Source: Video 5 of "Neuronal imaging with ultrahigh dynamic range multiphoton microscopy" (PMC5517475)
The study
The authors build an electronic add-on for multiphoton microscopes, called active illumination. It adjusts the laser power pixel by pixel by negative feedback from the detected fluorescence, and computes the sample strength from the measured signal and laser power. They test it on mouse brain structure and neural activity.

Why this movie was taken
It is the active-illumination recording in a set that also has conventional recordings at lower and higher laser power. Mitral/tufted cells and dendrites are filmed in vivo in the olfactory bulb of an isoflurane-anaesthetised Thy1-GCaMP3 mouse, through a craniotomy, about 300-350 µm deep, during odor stimulation (amyl acetate or 2-methyl butyraldehyde; which one is not stated). GCaMP3 reports calcium: brighter means more calcium. Single greyscale panel, 20x objective, converted from log back to linear scale. 3.2 µs per pixel, 3.2 frames per second, 50 frames. Odor onset time and scale are not given.

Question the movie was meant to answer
Does the calcium signal of individual cells and dendrites change around odor stimulation, in which structures and in which direction, and how are bright and dim structures recorded with this method?

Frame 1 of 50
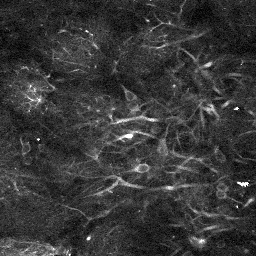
Mitral and tufted cells, the olfactory bulb's output neurons, are filmed here at rest or near it, in a plane that seems to cut from glomeruli into the outer external plexiform layer. At least three rounded patches of fine neuropil are probably glomeruli, where sensory axons expressing one receptor type excite the apical tufts of these cells: the left one holds a brightly branched tuft, the upper-left one only faint fibres under a brighter rim, and the one cut by the lower-left corner is already the brightest. Elsewhere lie scattered somata, probably tufted cells at this depth, and long, smooth, thick processes that look like lateral dendrites, which elsewhere are known to exchange glutamate for GABA with granule cells. Several somata appear as rings because GCaMP3 stays in the cytoplasm and out of the nucleus, a pattern usually taken as a sign of healthy cells.

Odor should raise calcium where input excites a cell's tuft and spikes invade its soma and dendrites; inhibition could lower it in cells with ongoing firing. The movie asks which compartments do either, and whether dim tufts can be read beside bright dendrites.

One frame cannot separate high calcium from high GCaMP3 expression or a thicker process, so the bright dendrites are not necessarily active. The few compact, very bright spots could be filled cells or autofluorescent material. This frame serves as a provisional baseline, since odor onset is unknown.

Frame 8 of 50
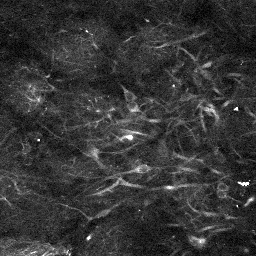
The tissue is probably moving slightly through the focal plane, and over these roughly two seconds no odor-evoked calcium response stands out from that motion. The central ring-shaped soma loses its clear nuclear hole as a process joining it comes into view, which suggests that the plane now cuts the cell at another level. A tapered soma to its upper right and its ascending dendrite fade, return together and fade again, while the thick dendrite nearer the glomeruli breaks into a short segment. Calcium can change a cell's brightness, but not which parts of its anatomy are cut. Breathing or pulse is the likely driver, though neither is recorded here.

The branched glomerular tuft is also about 10-15% dimmer, but its fine branches have changed pattern too, so this cannot be read as inhibition. The lower-left glomerulus swings as well, between about 10% above and 10% below its own mean, which could be motion or resting activity paced by breathing. The long branched dendrite stays comparatively steady, probably because it is thick or lies well within focus. Frame 1 alone is therefore a poor baseline: cells need comparing at matching depths.

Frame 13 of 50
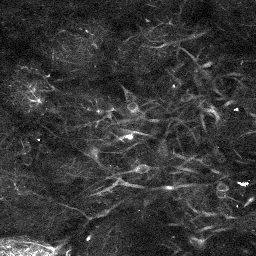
A glomerulus cut by the lower-left corner of the field is probably starting to respond to odor. Its neuropil rises about 70% above its resting mean in the last frame, far outside its resting swing, and a process at its edge brightens too. Calcium has most likely risen in the mitral/tufted tufts, as sensory axons excite them and spikes or dendritic depolarisation open calcium channels.

Motion alone explains this poorly. The somata and dendrites go in and out of focus about every three frames, near one second, which would fit breathing under isoflurane. The current frame therefore cuts most cells much as frame 10 did, when this glomerulus was still dim.

The other glomeruli show no rise, and the branched tuft on the left varies only within this cycle. That need not mean that input is confined to one glomerulus. The two ring-shaped somata stacked one above the other near the right edge also lift slightly, and the rise grows toward the part of the field that is probably scanned last in each frame. The odor drive may have begun while this frame was being read, so the apparent lead of this glomerulus could be partly a matter of timing within the scan.

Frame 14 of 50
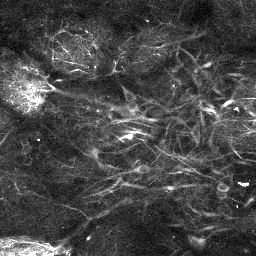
The odor response now reaches several glomeruli at once. The left one with the branched tuft fills with signal across its whole neuropil within a single frame, about 0.3 s, doubling its brightness, and a further patch of neuropil at the right edge of the field doubles in the same frame. The lower-left glomerulus climbs further, which makes its response firmer. Because the left glomerulus is probably read earlier in each scan, its real delay behind the lower-left one may be well under a frame.

The two upper glomeruli rise more slowly: the upper-left is up by about 60%, with branches standing out over the neuropil, and its right-hand neighbour by less. Such differences fit other work in which mitral/tufted responses vary in latency and rise time (PMC6597857), partly through sensory input.

The thick process leaving the left glomerulus appears along its length, so calcium has probably risen in an apical dendrite as well as its tuft, presumably through spikes; the frame rate is too slow to show direction. The upper of the two stacked ring-shaped somata near the right edge also brightens while keeping its outline. The central ring-shaped soma has lost its nuclear hole again, so motion continues alongside the response.

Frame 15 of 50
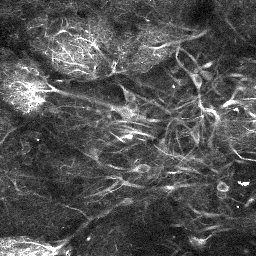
Odor-evoked calcium now fills the two upper glomeruli. The upper-left one, where branches first stood out, brightens throughout its neuropil to more than twice its resting level, and its right-hand neighbour nearly doubles. The left, lower-left and right-edge glomeruli stay bright, so their tufts are still depolarised or GCaMP3 has not yet decayed.

Output cells respond as well. Of the two stacked ring-shaped somata near the right edge, the upper brightens by about half while the lower, in contact with it, changes much less and both keep their outlines. Motion would not pick out one of two touching cells in this way, so calcium has very probably risen in that soma, most likely through spiking.

The left glomerulus's apical dendrite can be followed to a large soma beneath a pear-shaped cell, and that soma is about twice its resting brightness. On the right, a tufted cell with its apical dendrite appears below the upper-right glomerulus. Neither cell showed like this at any phase of the motion cycle before the odor response, so activity is the better explanation, although the plane also shifts: the pear-shaped soma shows a clearer nuclear hole. No clear inhibition is visible.

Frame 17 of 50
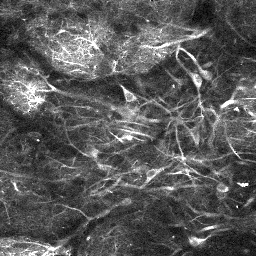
The odor response is still recruiting cells while the earliest glomeruli start to decay. A dim glomerulus at the lower centre of the field, beside the lower-left one, now brightens in neuropil and fine branches to about half above rest, roughly a second after the first onset. Below the central dendrites a triangular soma comes up to more than twice the brightness there before, partly hiding the ring-shaped cell next to it, and a soma near the bottom edge and several thin dendrites brighten too. Later recruitment could reflect weaker sensory drive, a different breath, or excitation building up in cells of other glomeruli.

The upper-left glomerulus and its neighbour reach their maximum. The lower-left one has already lost about 40% of its rise and the left one about 15%, which suggests early decay.

The large soma at the end of the left glomerulus's apical dendrite peaks one frame earlier, then blurs as the pear-shaped soma above sharpens into a ring. This dip is probably motion on top of raised calcium, since the soma remains well above rest, and it is not evidence of inhibition.

The looping processes on the right are apical dendrites of two neighbouring cells meeting at the edge of the upper-right glomerulus, possibly sister tufted cells. Both somata brighten, the second one frame or two after the first.

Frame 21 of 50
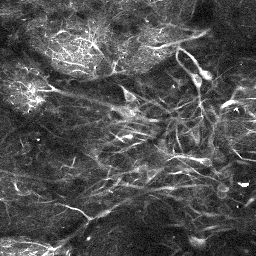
The response now splits into brief and sustained components. The lower-centre glomerulus brightens for one more frame and is nearly back at rest about a second later, a transient that its neighbours do not share. The left and lower-left glomeruli both fall to about half of their peak rise, leaving the branched tuft standing out on the left, while the two upper glomeruli and the right-edge one hold some 80-90% of theirs. Falling sensory input, adaptation or inhibition by periglomerular interneurons could each contribute; a single common end of the odor would not by itself make some fall so much earlier.

Output cells differ as well. The upper stacked soma is fading. The second of the two tufted cells below the upper-right glomerulus fills in and becomes very bright, while the first stays near its peak, and a soma with a long dendrite below the central dendrites climbs over several frames to more than twice its resting level. Such a gradual climb fits spiking better than a sudden plane shift.

A short, stub-like process beside the tufted pair brightened with the odor and now drops below its pre-odor level. That could be suppression after excitation, but it goes just as the second cell comes into focus, so a local depth shift is at least as likely. The large soma beneath the pear-shaped cell sharpens and blurs with the motion.

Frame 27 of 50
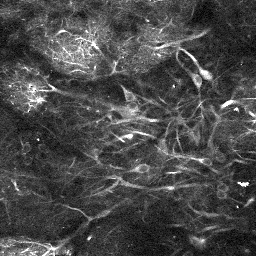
The odor response now wanes in the two upper glomeruli as well. Their diffuse neuropil dims gradually over about two seconds, to about 77% of peak rise in the upper-left and two-thirds in its neighbour, while branches within them stay sharp. Calcium is therefore probably falling in the tufts as excitation weakens and calcium is pumped out; GCaMP3's own decay smooths the time course. The left and lower-left glomeruli, which responded first, decline further and more slowly, both to roughly 40% of their peak rise, so glomeruli differ in duration, with the upper pair the more sustained.

The upper stacked soma near the right edge returns to its resting brightness with its ring unchanged, closing a transient of about three seconds in a cell that stayed in view throughout. Below the central dendrites, the triangular soma fades and the ring-shaped cell seen there before the odor emerges again. Its return therefore comes from loss of calcium in an overlying or adjoining cell, with a small change of plane perhaps helping, and not from recruitment of the ring-shaped cell.

The second tufted cell's soma stays bright, fluctuating from frame to frame, while the first dims a little. The large soma beneath the pear-shaped cell brightens briefly, then dims as a ring emerges between them, which is motion over a raised level.

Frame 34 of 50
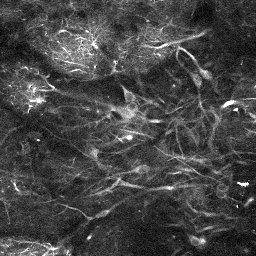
The glomerular odor response is still relaxing slowly, with no new glomerulus recruited. The upper-left glomerulus and its right-hand neighbour lose a little more diffuse neuropil signal while their main branches remain clear, yet they keep about two-thirds and half of their peak rise. The left and lower-left ones are down to about a quarter. Calcium is probably still being cleared from the tufts, with weak residual input prolonging the signal in the upper pair. Their decline is not smooth: both upper glomeruli and the right-edge one rise and dip together by a few per cent, while the left one does not. Breath-paced input could do this, as other work shows each breath driving these cells under anaesthesia (PMC3610170), but tissue motion is not excluded.

The second tufted cell's soma does not stay steadily bright: it dims, brightens and dims again about every three frames as its neighbour's nuclear outline changes, so this ripple is motion. Even its dimmest phase, however, lies above its brightest before the odor, and the first tufted cell's more constant soma is still nearly twice its resting level, so raised calcium probably persists in both. The large soma beneath the pear-shaped cell brightens on another phase of that cycle, while the ring-shaped soma below the central dendrites loses its clear nucleus. None of these ripples shows inhibition.

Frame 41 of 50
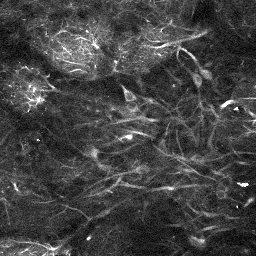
The odor response continues as a long tail in the upper glomeruli: their diffuse neuropil dips and recovers within about two seconds and still holds about 60% and 50% of its peak rise, and no new glomerulus joins. The left glomerulus keeps its clear tuft over a dimmer neuropil, and the lower-left one, near a fifth of its peak rise, is much closer to rest. Tuft calcium is therefore approaching rest in the early glomeruli but is still clearly raised in the upper pair, where slow GCaMP3 decay alone is unlikely to account for a signal this prolonged; weak remaining input is probable.

The large soma beneath the pear-shaped cell now shows the motion cleanly. It brightens every third frame, each time as the left glomerulus's apical dendrite becomes easier to follow toward it, then blurs as the ring-shaped cell beside it clears. This repetition fits tissue moving with breathing and modestly supports the proposed dendrite-to-soma link. At every phase the soma is nevertheless brighter than it was before the odor, so motion explains the ripple but not the earlier rise. The two tufted somata likewise stay above rest. No soma in view shows a lasting fall that would indicate inhibition.

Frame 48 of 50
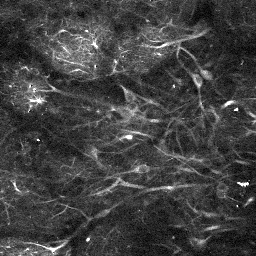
The odor response is nearly over in the glomeruli that answered first but not in the upper pair. The left and lower-left glomeruli keep only about a fifth or less of their peak rise and the right-edge one about as little, whereas the upper-left neuropil still holds about half of its own and remains nearly twice as bright as before the odor. No new glomerulus is recruited. Calcium in the upper tufts is probably still raised, through residual input or slow clearance. On the left, the branched tuft stands out much as it did at rest, so that brightness probably owes more to GCaMP3 content and thickness than to activity.

The cells still move through the plane: the tapered soma with a curved process below the central dendrites sharpens and blurs as views of the tissue recur about every three frames. The upper glomeruli brighten and dim together about half as often, roughly every 1.8 s, as in the preceding seconds. If one breath takes that long, the tissue would pass focus twice per breath and the neuropil would be driven once; faster breathing undersampled by the frame rate is another possibility.

The large soma beneath the pear-shaped cell and both tufted somata stay above their pre-odor brightness, so decay of calcium in these cells also seems incomplete.

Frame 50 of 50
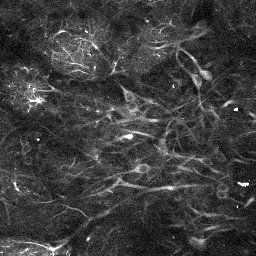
The system ends with recovery incomplete. The left and lower-left tufts have lost most of their odor-evoked calcium signal and the right-edge neuropil is close to rest, but the upper-left glomerulus is still about 60% and its neighbour over 30% brighter than before the odor, after another dip. No new glomerulus responds. The two tufted cells that meet at the upper-right glomerulus also remain clearly brighter than at rest, whereas the upper stacked soma and the triangular soma returned to rest seconds ago.

Frame-to-frame changes in the cells are mainly motion: the left glomerulus's apical dendrite drops out as the large soma beneath the pear-shaped cell fades and a smaller ring appears there.

Overall, calcium rises in at least six glomerular patches and in several somata and dendrites, some for about a second and others for more than ten. No soma shows a secure decrease. The stub-like process beside the tufted pair has stayed about 40% below its pre-odor level since shortly after the response began, through either lasting suppression or a local change of depth. Dim neuropil stays readable beside bright dendrites and spots, though tiny dark points trailing some specks are probably feedback artefacts.

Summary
In the olfactory bulb, sensory axons of one receptor type converge on a glomerulus and excite the apical tufts of its mitral and tufted cells. GCaMP3 reports the resulting calcium here, smoothed by its own decay. For about 3.5 s no odor response stands out. From 3.8-4.1 s (frames 13-14) calcium rises in the lower-left, left and right-edge glomeruli, which roughly double in brightness. The upper-left one and its right-hand neighbour climb more slowly and peak near 5 s, and a lower-centre glomerulus responds only from about 4.4 to 6 s. Several somata and dendrites brighten with them, some for two to three seconds, others to the end. The left and lower-left glomeruli lose half their peak rise by about 6-7 s, whereas the upper-left one keeps about half until nearly 15 s, so recovery is incomplete at 15.3 s. Throughout, tissue motion, probably breathing, moves cells through the focal plane.

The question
Largely answered for increases. At least six glomerular patches brighten and fade at different rates. Somatic excitation is secure in at least one cell: the upper of two touching ring-shaped somata brightens by over 60% and returns to rest by frame 25, while its neighbour changes less and both outlines hold. A triangular soma, a soma with a long dendrite and two tufted cells also rise beyond anything in their 13 resting frames, and the same cells rise after the same onset in both conventional recordings of this field, which argues against chance motion. Rapid ripples in somata are mostly motion. No soma shows a secure decrease; a stub-like process beside the tufted pair falls about 40% below rest after a brief rise in all three recordings, but a second cell enters focus there at the same moment. Faint neuropil stays readable beside bright structures, though the brightest tuft points reach the display maximum, so their peaks are understated. The low-power recording is visibly noisier; the high-power one looks about as clean but saturates bright tufts, dendrites and somata.

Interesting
First, glomeruli differ in duration from about one second to more than ten. Other work finds diverse latencies and durations in mitral/tufted cells, attributed to sensory input and juxtaglomerular inhibition (PMC6597857). I am sure of the durations. The onset order of the first glomeruli is not resolved: each frame is probably read line by line, and the first rise is confined to the part read last. Faster imaging with recorded respiration and GABA receptor blockers would separate these.

Second, the upper and right-edge glomeruli rise and dip together by about 5% roughly every 1.8 s late in the movie, while the left one does not. A similar slow ripple occurs in both conventional recordings, with a different period each time but always close to twice the main image-motion period. Breath-paced input is plausible, since each inhalation drives these cells under anaesthesia (PMC3610170), but motion or undersampled breathing could contribute. Recorded respiration would decide.

Third, two neighbouring tufted cells send apical dendrites that meet at the edge of the upper-right glomerulus, and the second peaks later and lasts longer than the first. If they are sister cells, they differ in timing despite shared input, as reported for sister tufted cells (PMC6597857). The convergence is clear, but a shared glomerulus is only moderately likely, and focus changes affect the second cell. A z-stack or single-cell dye filling would show it, and paired recordings would test correlated firing.

